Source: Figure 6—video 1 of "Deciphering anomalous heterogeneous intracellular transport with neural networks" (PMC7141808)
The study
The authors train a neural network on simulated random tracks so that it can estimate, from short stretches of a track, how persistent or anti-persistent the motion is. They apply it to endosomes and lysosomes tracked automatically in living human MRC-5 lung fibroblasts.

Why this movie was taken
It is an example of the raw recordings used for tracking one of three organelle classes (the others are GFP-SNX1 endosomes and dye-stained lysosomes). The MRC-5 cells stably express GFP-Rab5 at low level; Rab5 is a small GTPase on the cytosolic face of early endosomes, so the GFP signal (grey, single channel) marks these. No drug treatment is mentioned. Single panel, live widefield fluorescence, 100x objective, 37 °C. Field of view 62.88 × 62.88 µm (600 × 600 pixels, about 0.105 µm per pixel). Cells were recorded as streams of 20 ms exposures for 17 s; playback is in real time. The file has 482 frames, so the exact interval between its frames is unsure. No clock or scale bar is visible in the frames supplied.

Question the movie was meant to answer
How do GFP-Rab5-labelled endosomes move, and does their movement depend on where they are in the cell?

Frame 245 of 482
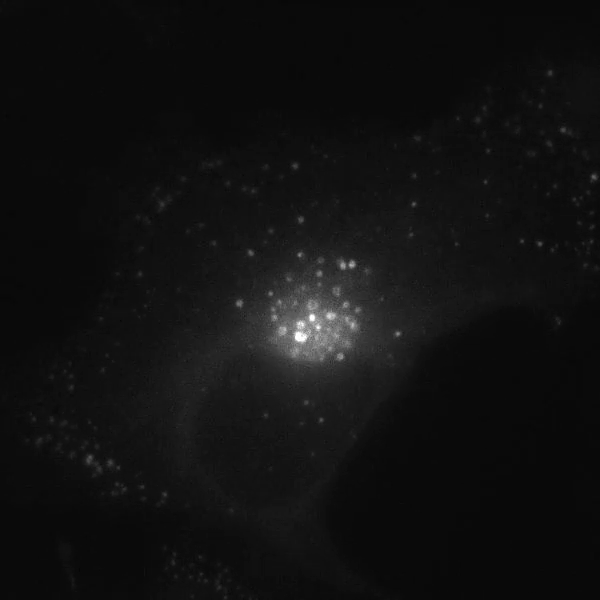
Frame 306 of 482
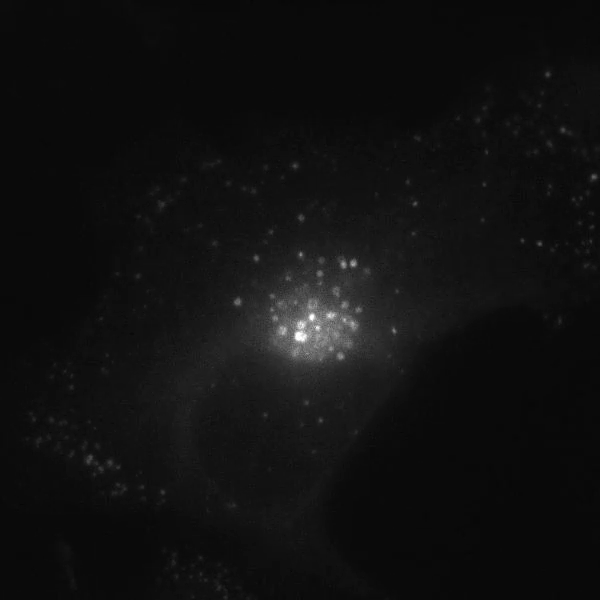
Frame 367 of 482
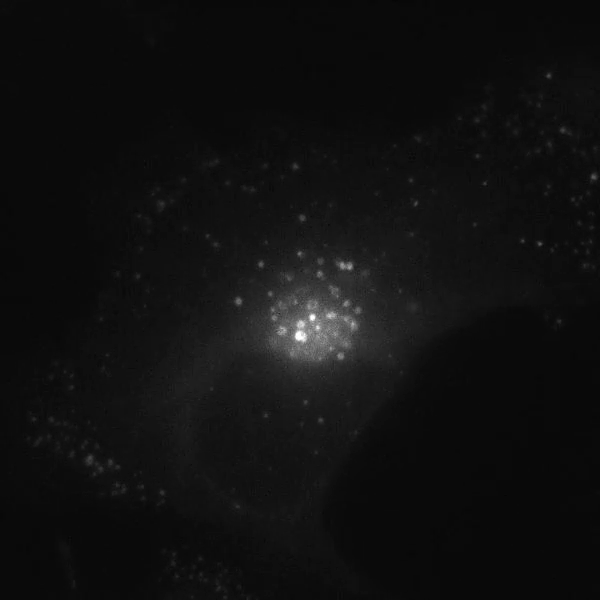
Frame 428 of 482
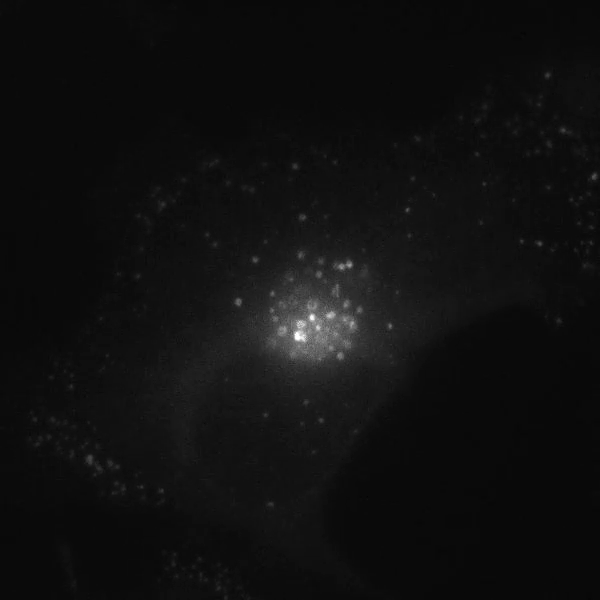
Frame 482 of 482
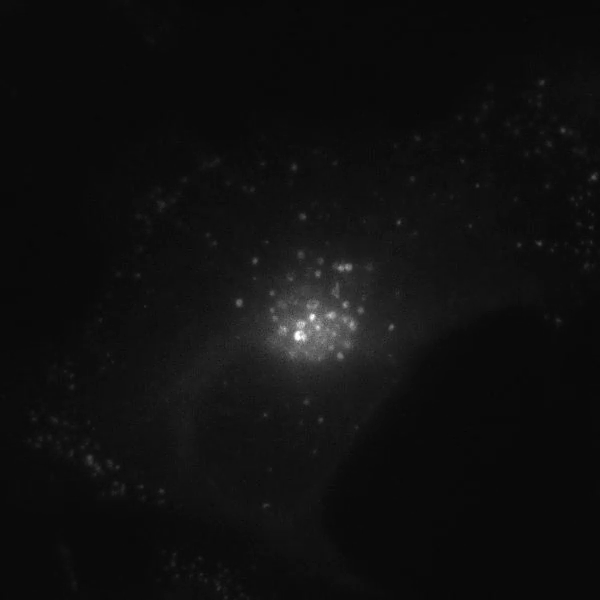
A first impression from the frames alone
A ring-like early endosome meets a small one, then becomes a long tapered body that lasts to the end. Seen: a small endosome drifts about 1 µm, reaches the ring by about frame 367, the ring outline becomes irregular, and by frames 413-428 the joined body is about 1.4 µm long with a narrow point facing away from the nucleus. It is still tapered at frame 482. Known: Rab5 effectors tether and fuse early endosomes, and sorting tubules can be drawn out by motors. Inference: docking may be followed by fusion with shape change, or by a motor pulling a tubule from the joined membrane. The contact lasting several seconds argues against chance crossing.

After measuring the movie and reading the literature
Small endosome joins a ring and stays distinct
In one encounter, a small early endosome drifts to a ring-shaped one, touches it and ends up sticking out from its far side; the apparent new tail carries about as much light as the small endosome did, so no newly pulled tube needs to be assumed.

Early endosomes meet, tether and often fuse, and Rab5 directs this (established). The first reader saw a ring-like endosome in the juxtanuclear cluster meet a small one and become a long tapered body, and suggested fusion with a shape change or a tubule pulled by a motor. This is one encounter in one cell, and the movie cannot test fusion, cargo mixing, depth or motors.

The event is in the pixels. The small endosome sat about 1.9 um from the ring for some 300 frames, then drifted in and touched it at about frames 358-367. The joined body lengthened from 1.33 um, the ring alone, to 1.92 um in frames 452-466 and was 1.79 um at the end; the ring alone never passed 1.58 um. Drift and repeated frames do not explain it. The ring already carried a lower knob, so only the outward point is new.

What is the point made of? The joined body gained about 670 units of light, close to the 710-760 of the small endosome. After subtracting the earlier ring, a compact spot of about 600-950 units can be followed from before contact to the tail, apart from a few frames where it merges with the rim. Pasting the lone small endosome onto the lone ring reproduces the length within about 2%. Full mixing should have lifted the lower half of the ring by about a quarter; it ended at its earlier value. So the tail is best read as the arriving endosome's signal, still distinct.

Several results count against this. The tail is about 12% narrower than the lone endosome, although one of three references narrowed as much. The ring brightened briefly around frames 376-412, so partial mixing is possible. The same spot fit on the ring alone reached 1015 units in one of 20 frames. The path to frame 388 is nearly straight, so a graze at another height is not excluded.

About 3 of 11 candidates in the SNX1 movie look like similar joinings by eye. The source paper treats such spots as tracks and does not describe the encounter. Docking of Rab5 vesicles on sorting endosomes for seconds is published (PMC9359993), as are joined endosomes with distinct domains (PMC7194439).

Verdict: a real, ordinary kind of endosome encounter. Contact is supported; reshaping or a pulled tubule is possible but not needed. A cargo or membrane marker with z-sections would decide.

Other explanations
1. Fusion, then the joined membrane stretched or a tubule pulled by a motor. For: seconds-long contact, narrower and continuous outward tail, distance growing over frames 388-457, brief gain in ring light. Against: tail flux is about that of the arriving endosome, the ring ends without lasting gain, tail partly retracts after 457. About 0.18; the motor is untested.
2. Chance overlap at different heights. For: no z, and the path to frame 388 is close to a straight line grazing the top of the rim. Against: it then turns outward and stays within about 8 px for some 100 frames. About 0.1.
3. Tilt or turn of the ring. Against: lower knob stays at about (337, 295) in frames 341-479 and light rises. About 0.01.
4. Drift, focus or compression. Against: low drift, no repeats, seen in 5-9 frame averages. About 0.01.

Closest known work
Nearest: PMC9359993 (opened in passages). Rab5 vesicles dock on SNX1 sorting endosomes for seconds (kiss-and-run, 4 s steps in HeLa, n = 41) and some fuse with a larger sorting endosome. Same: small Rab5 body docking on a larger sorting compartment for seconds. Differs: two markers and knock-outs there; most docked Rab5 vesicles lost light, here it is about steady; no departure seen here.
PMC7194439 (opened in passages): EEA1 endosomes join incoming EGF vesicles in two-domain hybrids, and endosomes 'dance' and fuse, one throwing a membranous protrusion to the other. Same: joined body with distinct parts. Differs: cargo marker and ligand.
PMC9845747 (review, opened in passages): motors and endosomal tubules in general.
PMC4021352 (abstract only): motors give longitudinal tension to carriers in another pathway.
Remembered reports on GFP-Rab5 endosome fusion and on fusion inducing motor-driven tubules were not found and not read.
Left as new: only the path of the patch across the rim followed by outward projection, in one event.

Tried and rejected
Tail as a new tubule adding or redistributing ring membrane: not needed by flux or paste test. Full mixing of Rab5 through the ring: predicted gain absent at the end. Ring rotation: lower knob does not move. Narrowing as proof of a tubule: small, and one reference narrowed as much. 'Walks round the rim' as a claim: weakened, because the path is nearly straight until frame 388. Large-box residual sums were discarded: their null drifts to -1400 in frames 200-340. The ring template shift varies by up to 1 px, which makes predicted lower-half values jump between about 1740 and 1890 while observed values end near 1530-1730, so this paste-based comparison is rough and the ring was, if anything, dimmer. Two scripts failed or stopped early.

